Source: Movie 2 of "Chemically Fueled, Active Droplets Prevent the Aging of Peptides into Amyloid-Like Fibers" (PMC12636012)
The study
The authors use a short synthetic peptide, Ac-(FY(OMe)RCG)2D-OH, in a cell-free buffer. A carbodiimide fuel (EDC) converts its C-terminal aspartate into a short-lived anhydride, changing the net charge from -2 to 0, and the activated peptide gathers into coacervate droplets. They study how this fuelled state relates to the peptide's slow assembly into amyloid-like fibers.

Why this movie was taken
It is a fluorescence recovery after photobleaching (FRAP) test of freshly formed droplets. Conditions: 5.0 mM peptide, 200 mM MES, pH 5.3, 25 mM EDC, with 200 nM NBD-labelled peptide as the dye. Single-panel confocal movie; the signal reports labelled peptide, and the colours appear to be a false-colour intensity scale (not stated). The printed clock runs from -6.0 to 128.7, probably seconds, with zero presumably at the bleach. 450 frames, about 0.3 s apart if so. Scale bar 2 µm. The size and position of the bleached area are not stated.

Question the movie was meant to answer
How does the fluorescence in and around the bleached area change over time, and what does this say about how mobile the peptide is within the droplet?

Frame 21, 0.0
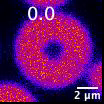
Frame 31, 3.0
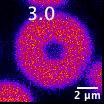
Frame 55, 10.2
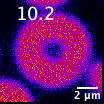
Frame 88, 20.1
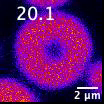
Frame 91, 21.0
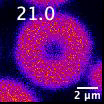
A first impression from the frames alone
The bleached deficit is nearly conserved while it spreads: peptide trades places inside the droplet and hardly exchanges with the solution. The frames show a narrow dark spot turning into a broad, shallow hollow. The notes' values for relative depth and half-depth width are 0.80 and 1.8 µm just after the bleach, 0.55 and 2.1 µm at 61, 0.44 and 2.4 µm at 98, and 0.36 and 2.7 µm at the end. Depth times width squared then stays within about 10% (roughly 2.6, 2.4, 2.5 and 2.6). For in-plane diffusion of a bleached column this product should be constant. It should fall if intact label entered from the solution, from above or below the plane, or if NBD recovered in place. A large immobile pool would keep the width fixed. This goes beyond showing slow recovery, because it suggests internal redistribution alone accounts for the signal over about two minutes. It assumes a roughly Gaussian dip and a linear intensity scale.

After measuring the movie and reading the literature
Bleached spot spreads out rather than refilling
In the one fresh fuel-driven peptide droplet filmed, a bleached spot spread sideways with nearly the same total of missing light for about 45 seconds, as expected if molecules mix slowly inside; the spot is too far from the surface for this to show whether peptide exchanges with the solution.

A hole bleached in a droplet can fill because molecules inside trade places, or because intact molecules arrive from elsewhere. The first reader argued for the first alone, and concluded that peptide hardly exchanges with the solution.

The test that second conclusion needs, a whole-droplet bleach with fading controls, is missing. This movie cannot stand in for it: when I let a model droplet swap its surface instantly with unbleached solution, the deficit in the imaged plane changed by 0.1% in 120 s. At this slow diffusion the surface is out of reach of a central spot, as the literature says of partial bleaching.

What is seen, in one droplet of one, is spreading. After converting colours to intensity, the dip's sigma grows from 0.67 to 1.24 µm while its depth halves. The integrated missing signal stays at 2.80-2.93 µm2 for 46 s, then rises to 3.42. Noise-matched synthetic movies of pure diffusion show a false upturn to 3.1-3.26 at the end, but not the 7-14% excess at 46-91 s, which is unexplained. Neighbour-based corrections scatter widely. The same synthetic test would have revealed refilling at 0.0015 per second. So internal diffusion, at about 0.0025 µm2/s, is enough for the first 45-60 s; most label is mobile, and a very thin bleach is disfavoured. The axial shape of the bleach is untested.

Movie 3, one 3-day-old droplet about 0.7 µm in radius, shows a seesaw: a bright cap dims, the dark side brightens, and the raw total stays at 0.178 of its starting value. That repeats internal redistribution, although slight rotation is not ruled out. It rules out freely diffusion-limited exchange in my model (at least 0.69 expected for R 0.66-0.8 µm). It does not show a closed droplet, because fading is uncorrected. The paper's own fading-corrected curve for three old droplets recovers from about 0.25 to 0.65 (Fig. S19A). If they were bleached as fully as Movie 3's, that needs intact label to enter.

The paper plots spot recovery and D = 0.0034; Fig. 4 has no FRAP. I found no spatial deficit or exchange statement there. Internal mixing in coacervates is established, as is profile-based analysis. The finding is an ordinary diffusion signature; the claim about exchange is untested here.

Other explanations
1. Real exchange at the surface that never reaches the spot: not excluded in Movie 2; Fig. S19A favours some entry in old droplets. About 65% that exchange is at least moderate.
2. Refilling from above and below: a bleach of axial sigma 0.7-1 µm would lose about 15-23% by 120 s at D=0.0018, more at higher D; sigma 1.5-2 µm loses 5-8%, cones gain 7-11%. Thin disc disfavoured, moderate depth not. About 25% that it contributes.
3. NBD recovery in place or uniform refilling: 0.0015 /s and above disfavoured; slower not. About 5%.
4. Large immobile pool: the width should stay fixed; it nearly doubles. Rejected for most label.
5. Display artefact: explains much of the upturn after 100 s, not the early constancy, because synthetic refilling is recovered as a fall.
6. Refilling masked by uneven fading or a focus change: possible after 46 s, when the deficit rises unexplained, neighbours disagree and edge radius moves 36.4 to 37.8 px. About 15-20%.
7. For Movie 3, rotation or drift instead of mixing: the bright side turns slightly towards the left (sectors) while the far side brightens; not fully separated.

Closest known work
Nearest: PMC9758202 (opened), half-bleach of PLL-HA coacervates: the unbleached half loses what the bleached half gains, 'preferential internal mixing' without significant exchange. Same logic; different material, and its bleach reaches the surface.
PMC8580480 (opened): fits space-time FRAP profiles to separate inside diffusion from boundary recovery. Same method idea.
PMC13645380 (opened): partial FRAP mainly measures internal mixing; full FRAP is needed for exchange.
PMC10582082 (opened): NBD-peptide spot FRAP in fuelled complex coacervates, D 0.03 µm2/s, about ten times faster.
PMC7560875 (opened): fuelled RNA droplets, 'rapid exchange of building blocks' in the abstract; no FRAP passage returned.
Left as new: only the integrated-deficit measurement for this peptide, in one droplet.

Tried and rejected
Gaussian depth x width squared: poor early fit, rises 70%. Neighbour normalisation: the three cropped neighbours disagree. Fit of all frames gives a negative refill rate, -0.002 /s, unphysical. A D below the paper's: rejected as fit bias. First simulations were less noisy than the movie; repeated noise-matched. My earlier draft gave Movie 3's radius as 1.5 µm; the scale bar gives 16 px = 0.7 µm. It also took Movie 3's flat total as support for slow exchange; withdrawn because of fading and Fig. S19A. Edge-rim test in Movie 2: too weak, edge drifts. No duplicate frames. One batch failed from a variable clash and was rerun.

